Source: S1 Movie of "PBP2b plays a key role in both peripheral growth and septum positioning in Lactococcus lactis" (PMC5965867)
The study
The authors examine growth and division in the ovoid bacterium Lactococcus lactis, using fluorescent fusions of the cytoskeletal protein FtsZ and the cell wall enzyme PBP2b, mutants, and β-lactam antibiotics.

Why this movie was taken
It is part of the basic description of normal growth, without a β-lactam treatment. The cells are strain NZ3900 (wild-type background) carrying plasmid pGIBLD031, which expresses FtsZ fused to the yellow fluorescent protein Venus from a nisin-inducible promoter. They grow on an agarose pad of diluted M17G medium with nisin. This file is the single phase-contrast channel: cells are dark on a grey background with a bright halo, and the Venus signal is not shown (it is in the companion S2 Movie). Pictures were taken every 10 min for 90-120 min; the file has many more frames than that, so frames are probably repeated or blended. No clock or scale bar is visible in the two frames checked.

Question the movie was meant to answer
How do the length and outline of individual cells change over time during growth and division?

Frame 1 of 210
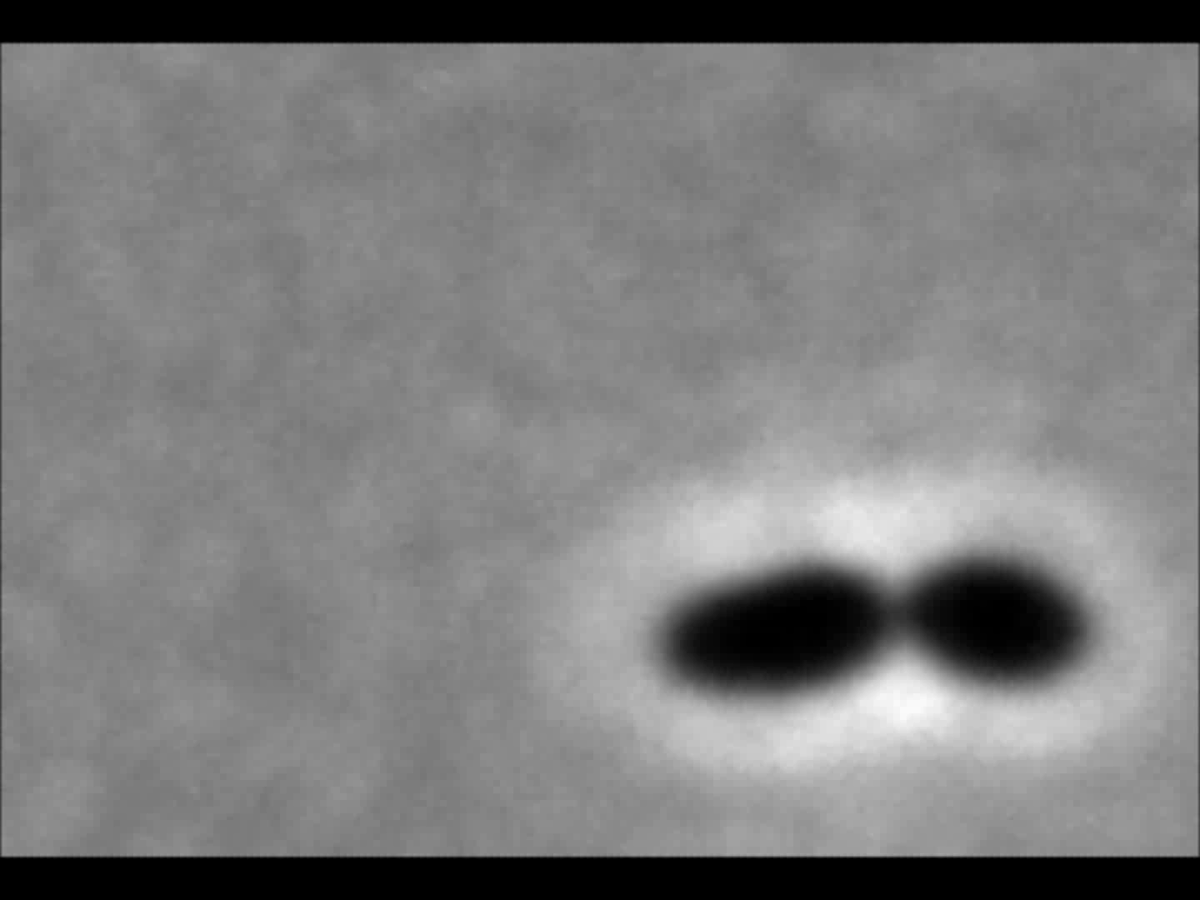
Lactococcus lactis is an ovococcus, a slightly elongated, football-shaped bacterium whose form is held against turgor by a peptidoglycan wall. In ovococci, FtsZ polymerises into a ring at midcell and recruits the wall-building enzymes there. Peripheral synthesis, which depends on PBP2b, inserts wall that lengthens the cell, while septal synthesis builds the cross-wall that hydrolases later split into two new poles. Successive division planes are usually parallel, so daughters that stay attached form pairs and short chains. These cells also make FtsZ-Venus from a nisin-induced plasmid, in addition to their own FtsZ. That signal is not shown here, so phase contrast reports only the cell outline, and the movie asks how length and constriction change through a cycle without antibiotic.

The system starts as a pair of probable sisters, joined pole to pole at a deep, narrow neck, so their division is nearly or fully complete; phase contrast cannot tell whether the septum is closed or the cytoplasms are separate. The sisters are unequal: one is clearly longer, with a nearly straight flank and no definite midcell constriction, while the other is a shorter ovoid. The longer cell may be further into elongation, or the division may have been asymmetric; a single frame cannot distinguish these.

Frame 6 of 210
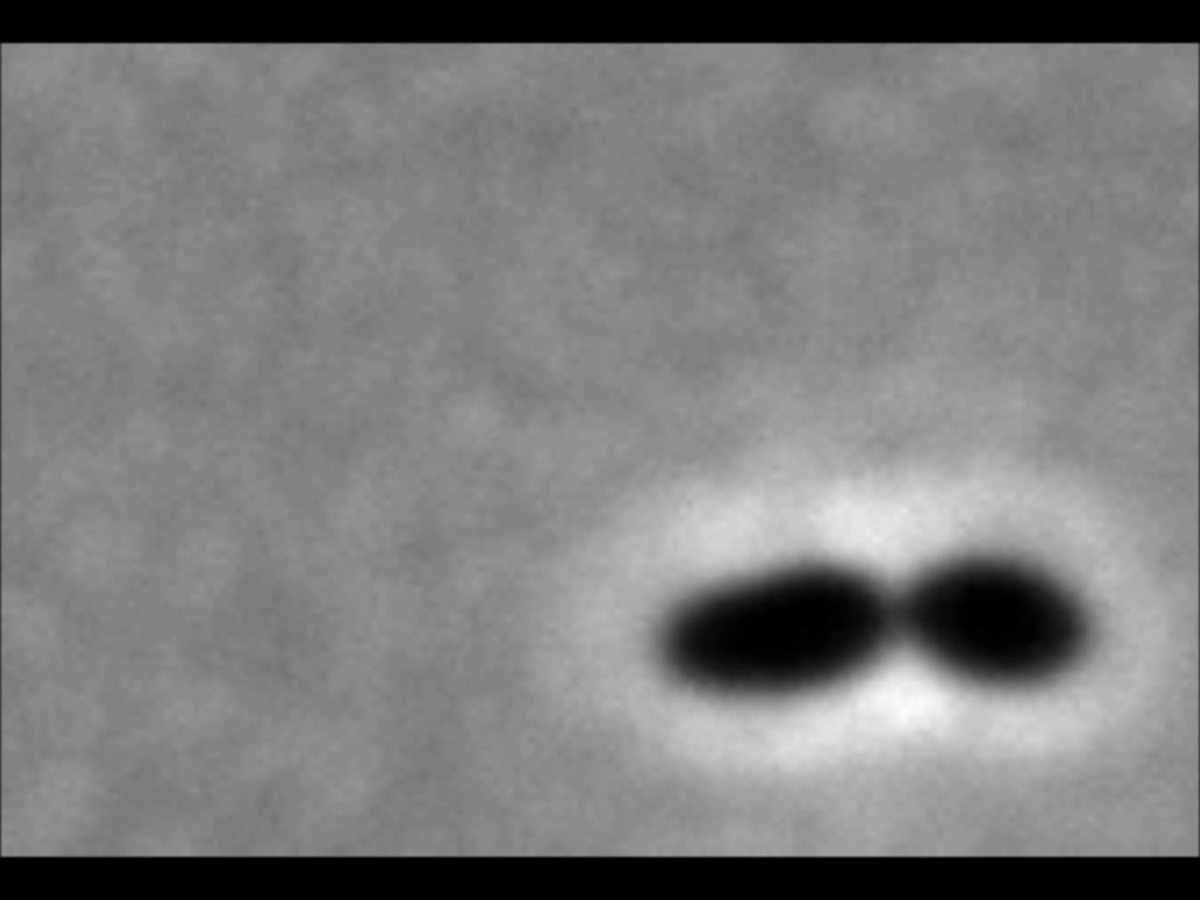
The two sisters show no visible growth or further separation over this interval: both keep the same length and outline, the neck between them is just as deep, and the longer cell still has no constriction at its middle. This says little about their physiology, because pictures were taken only every 10 min and these frames are probably repeats of a single exposure, so little or no real time may have passed. The stillness therefore should not be read as a lag or a growth arrest, nor as evidence that the septum is stable. Wall synthesis may well be under way at midcell in each sister, but it can be judged here only once it has changed the outline. The inequality between the sisters also remains unexplained; whether the longer one constricts first will help show if it is ahead in its cycle.

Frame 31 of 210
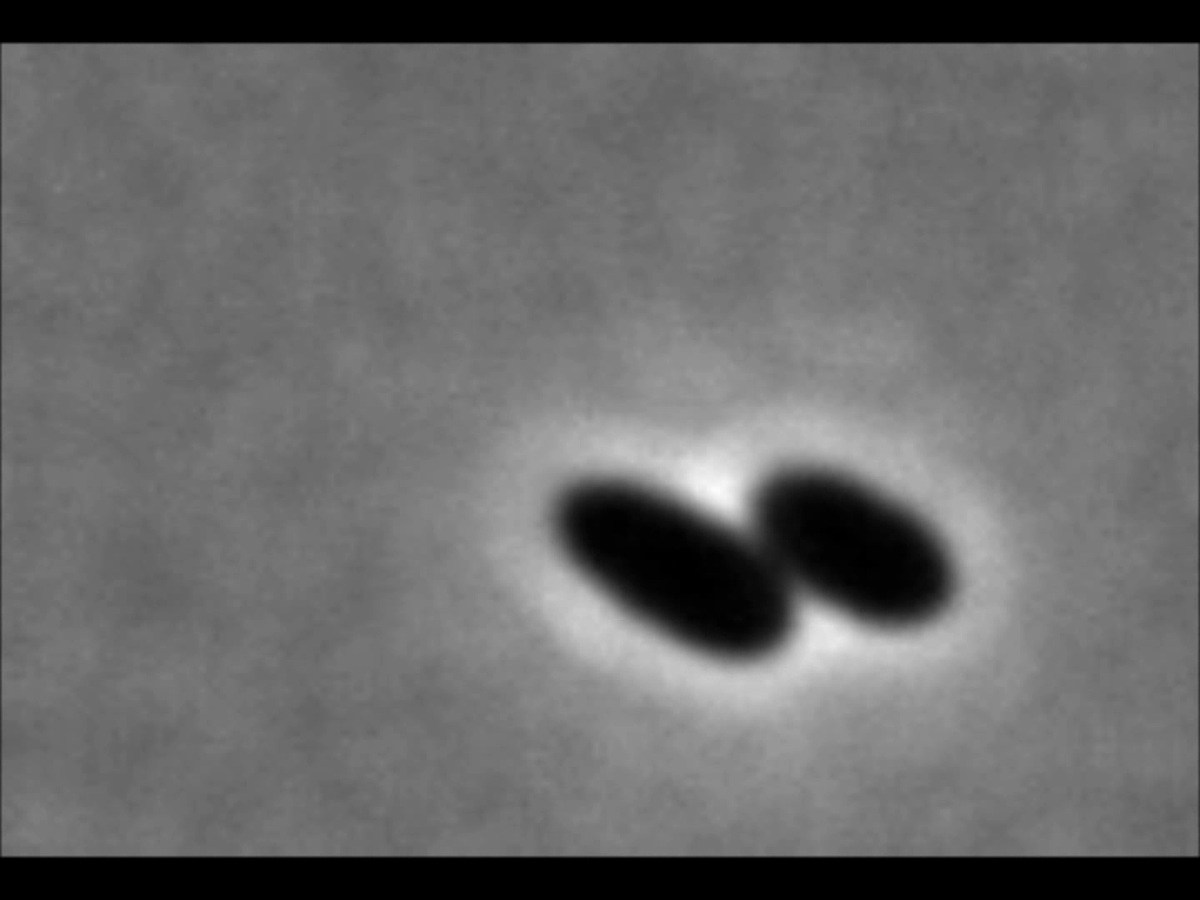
The sisters have come apart at their shared division site enough to pivot and slide past each other. They now lie staggered and nearly parallel, each touching the other beside a pole instead of sharing an end-to-end neck. Such freedom implies that the septum was closed and the wall between them largely split, probably by peptidoglycan hydrolases such as AcmA, the main autolysin known in L. lactis; remaining wall links cannot be excluded. The pivot came as one abrupt jump, so its true speed is hidden by the sampling, and growth pressure or settling on the agarose could have driven it.

Both cells are also roughly 10–15% longer over two exposures, with less widening, and the longer one has almost parallel flanks. Lengthening without constriction fits peripheral wall synthesis, although sharper focus and a change in tilt may account for part of it. Neither midcell is indented, so the longer sister is not yet shown to be ahead in its cycle.

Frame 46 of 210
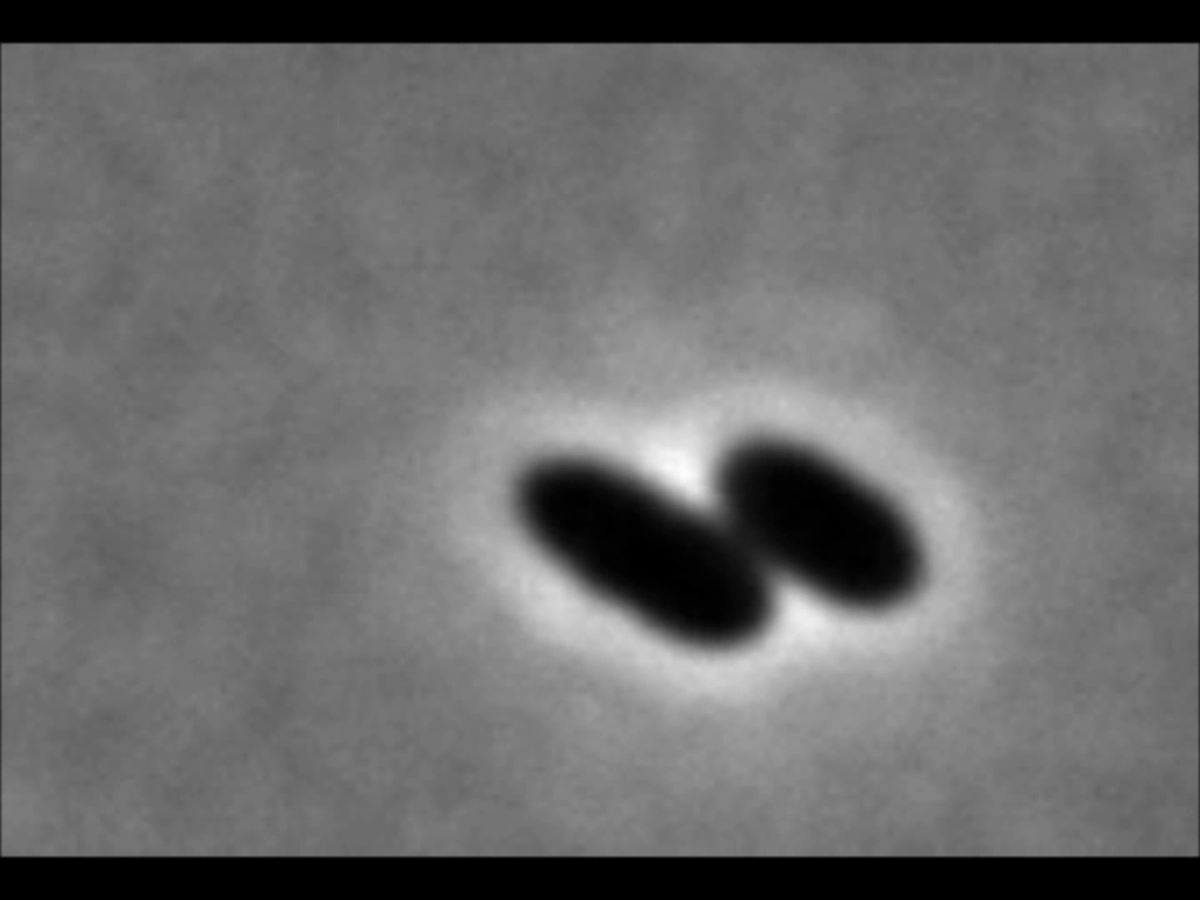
The longer sister keeps elongating: it is roughly 8–10% longer with little change in width, while the shorter one gains only a few percent, close to what can be resolved. Lengthening at nearly constant width fits peripheral wall synthesis, in which PBP2b-dependent insertion near midcell pushes the existing halves apart. The longer cell's flanks are straight, at most slightly flattened at the middle, so septal synthesis has not yet produced a clear constriction; a septal ring could already be assembled without showing in this channel.

The outlines hold still and then change in one step, probably one new 10-min exposure, so this is growth sampled in time, not a burst. The sisters remain in contact and have turned slightly, lying a little more side by side, as expected if elongating cells push on each other once their poles are free. Their joint displacement is probably stage drift rather than movement, since L. lactis is non-motile.

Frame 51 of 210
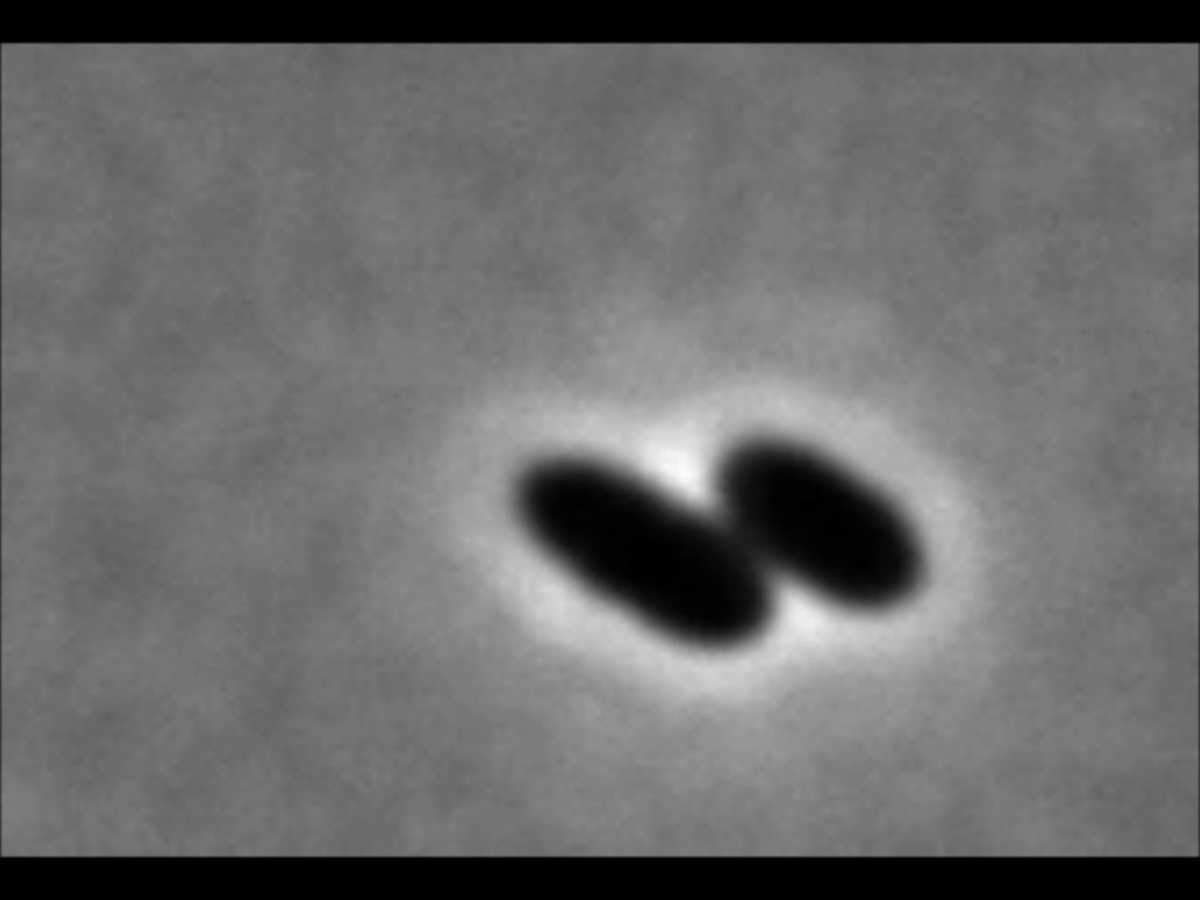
Neither sister visibly changes over this interval: both keep the same length, width and outline, they touch at the same place, and neither has a clear indentation at midcell. These frames are most likely repeats of one 10-min exposure, so the stillness is no evidence of a pause in wall synthesis or of a growth arrest.

What the exposure does show is one state of the cycle: the longer sister is elongated, with nearly parallel flanks and at most a slight flattening at its middle. That fits a cell still dominated by peripheral synthesis, although early septal growth too shallow to resolve would look the same. The next real exposure should be more informative, since a notch at midcell in the longer cell before the shorter one would support the idea that it is ahead in its cycle.

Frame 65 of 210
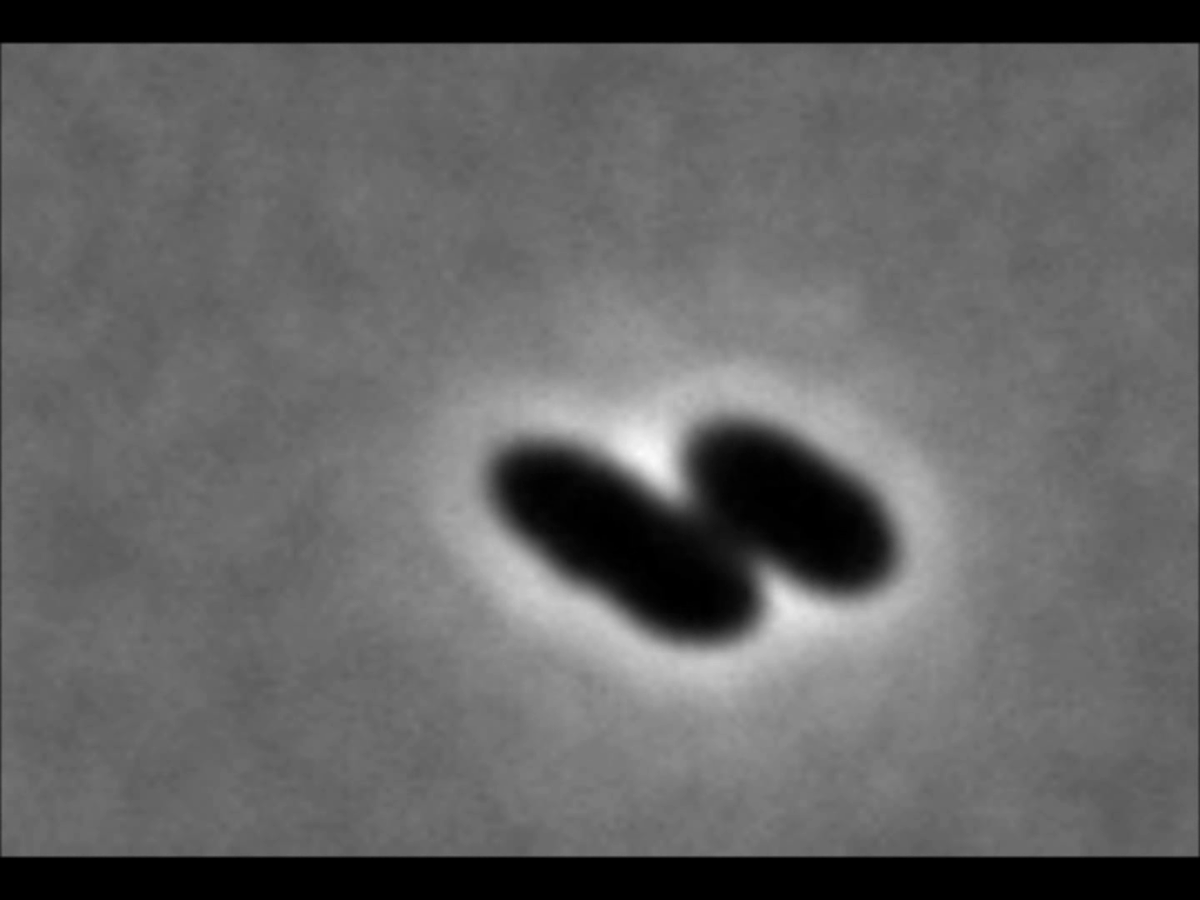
The longer sister is beginning to constrict while it continues to lengthen. It has gained roughly 8–10% in length at nearly constant width, and its free flank now has a shallow notch at about midcell. The matching side lies near the contact with its sister, so a full ring of constriction cannot be confirmed, and slight bending could contribute. Still, the position fits the FtsZ-guided division site, where septal synthesis is probably drawing the wall inward while peripheral synthesis still adds length. In other ovococci these two modes overlap in time, and this combination is consistent with that.

The shorter sister lengthens only a few percent, near the resolution limit, and has no definite notch. The longer cell constricting first supports its being ahead in its cycle, though whether because it was born larger or started earlier remains open. The change again arrives in one step, so the onset is timed only to within one sampling interval.

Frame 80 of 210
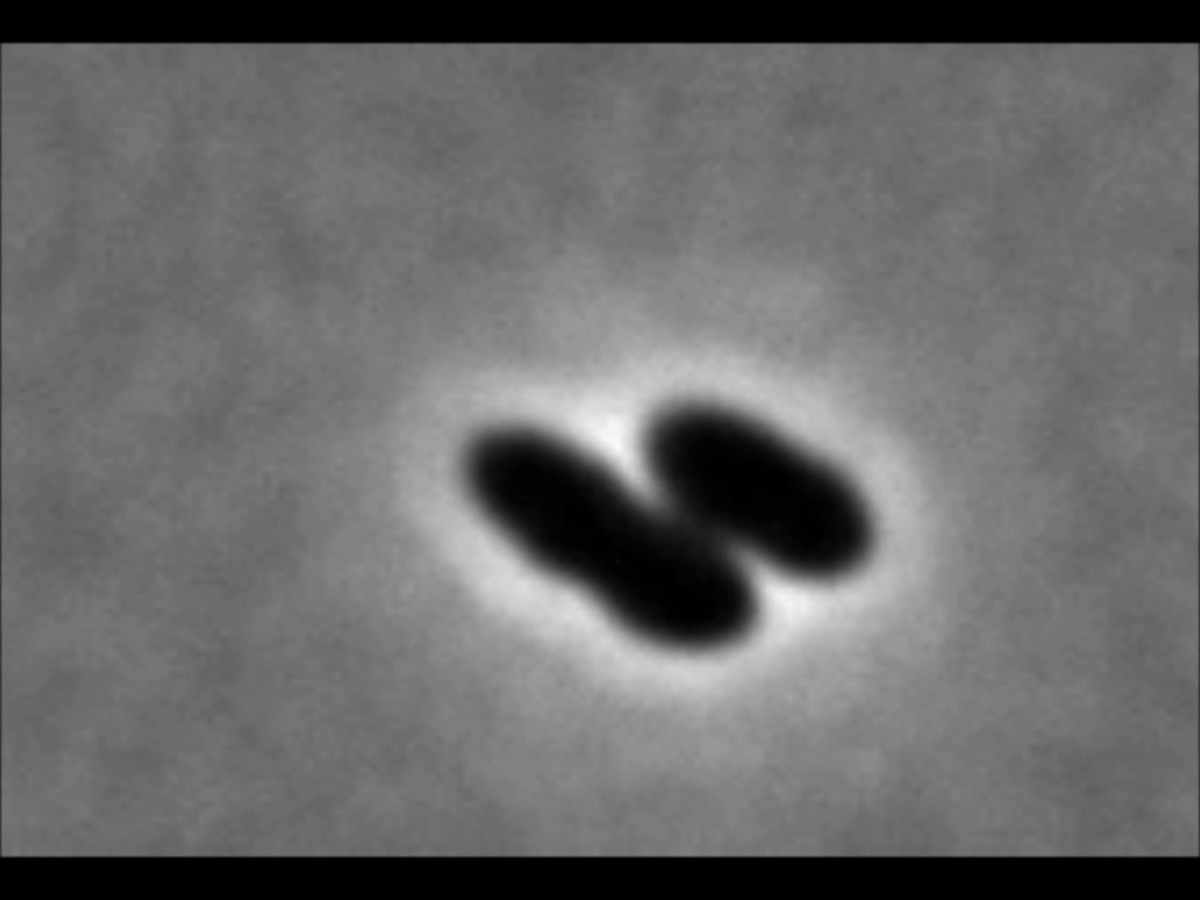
The longer sister's division site is constricting further while the cell keeps elongating. It gains roughly another 8–10% in length without obvious widening, and the notch on its free flank is deeper and still near midcell. Persistence and deepening at the same place make a division furrow more likely than a bend, although the opposite flank is still partly hidden by its sister. Septal synthesis is probably drawing the wall inward there while peripheral synthesis continues to add length. The two halves remain broadly joined, so the septum is far from finished.

The shorter sister lengthens by about 5%, and its free flank now dips very slightly near the middle, possibly the first sign of its own constriction. If this deepens, both cells are following the same sequence with the shorter one behind. They also lie slightly more side by side, probably because growth pushes them along each other. The change again comes in one step, so the rate of furrowing within the interval cannot be read.

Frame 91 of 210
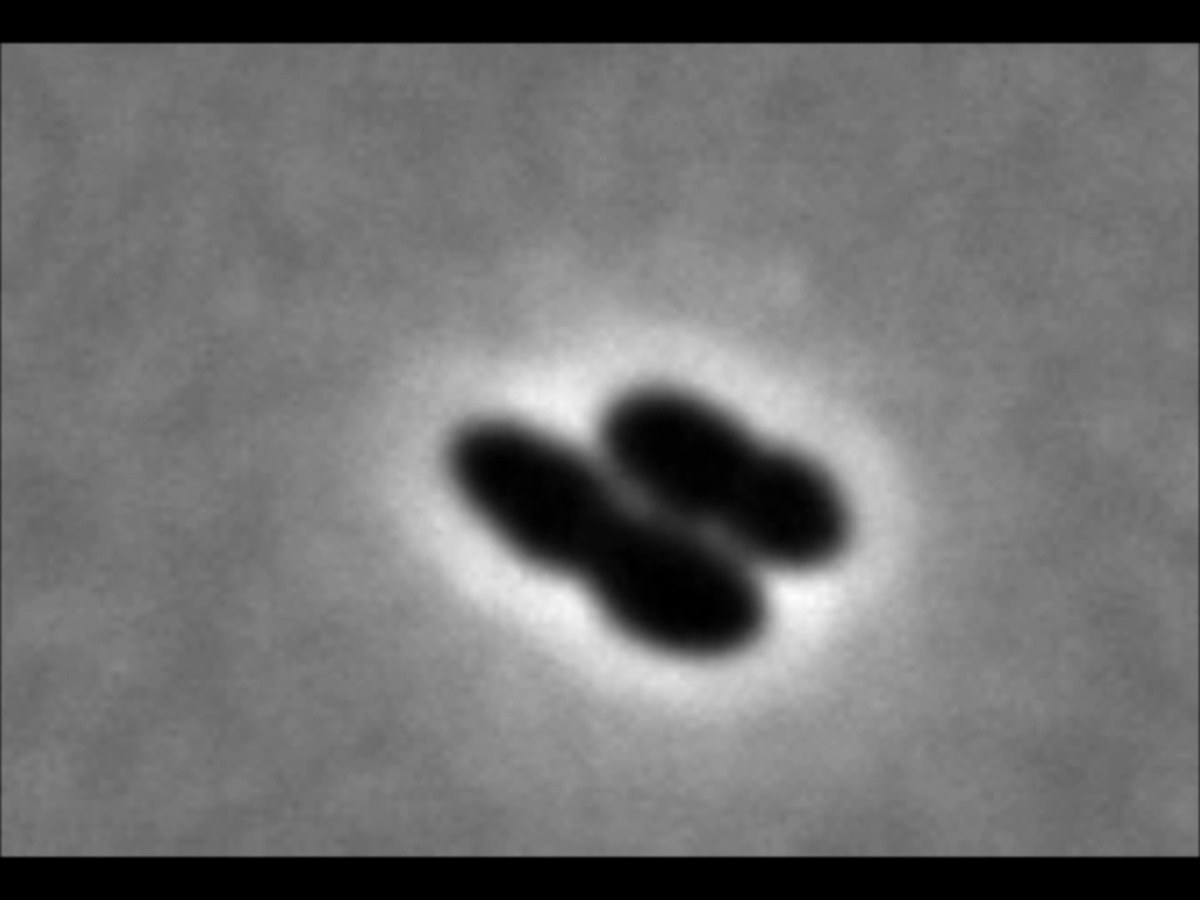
Both sisters are now constricting, and the longer one has a true division furrow. Indentations lie on both of its flanks, near midcell, with a narrowed but still continuous neck between two ovoid halves. This makes bending an unlikely explanation for its earlier notch. Septal synthesis at the FtsZ-guided site is probably drawing the wall inward, although phase contrast cannot show whether the cross-wall has closed. The cell is also roughly 10% longer without obvious widening, so elongation continues alongside constriction.

The shorter sister's faint dip has become a clear notch, with a weaker indentation opposite it, and the cell has lengthened by about 9%, nearly as much as its sister. It therefore follows the same sequence, visibly constricting later and at a shorter length, so one fixed length does not set the onset in both cells. Its halves look slightly unequal, but blur limits that judgement. The sisters have slid further side by side, probably pushed by growth and loosened contact.

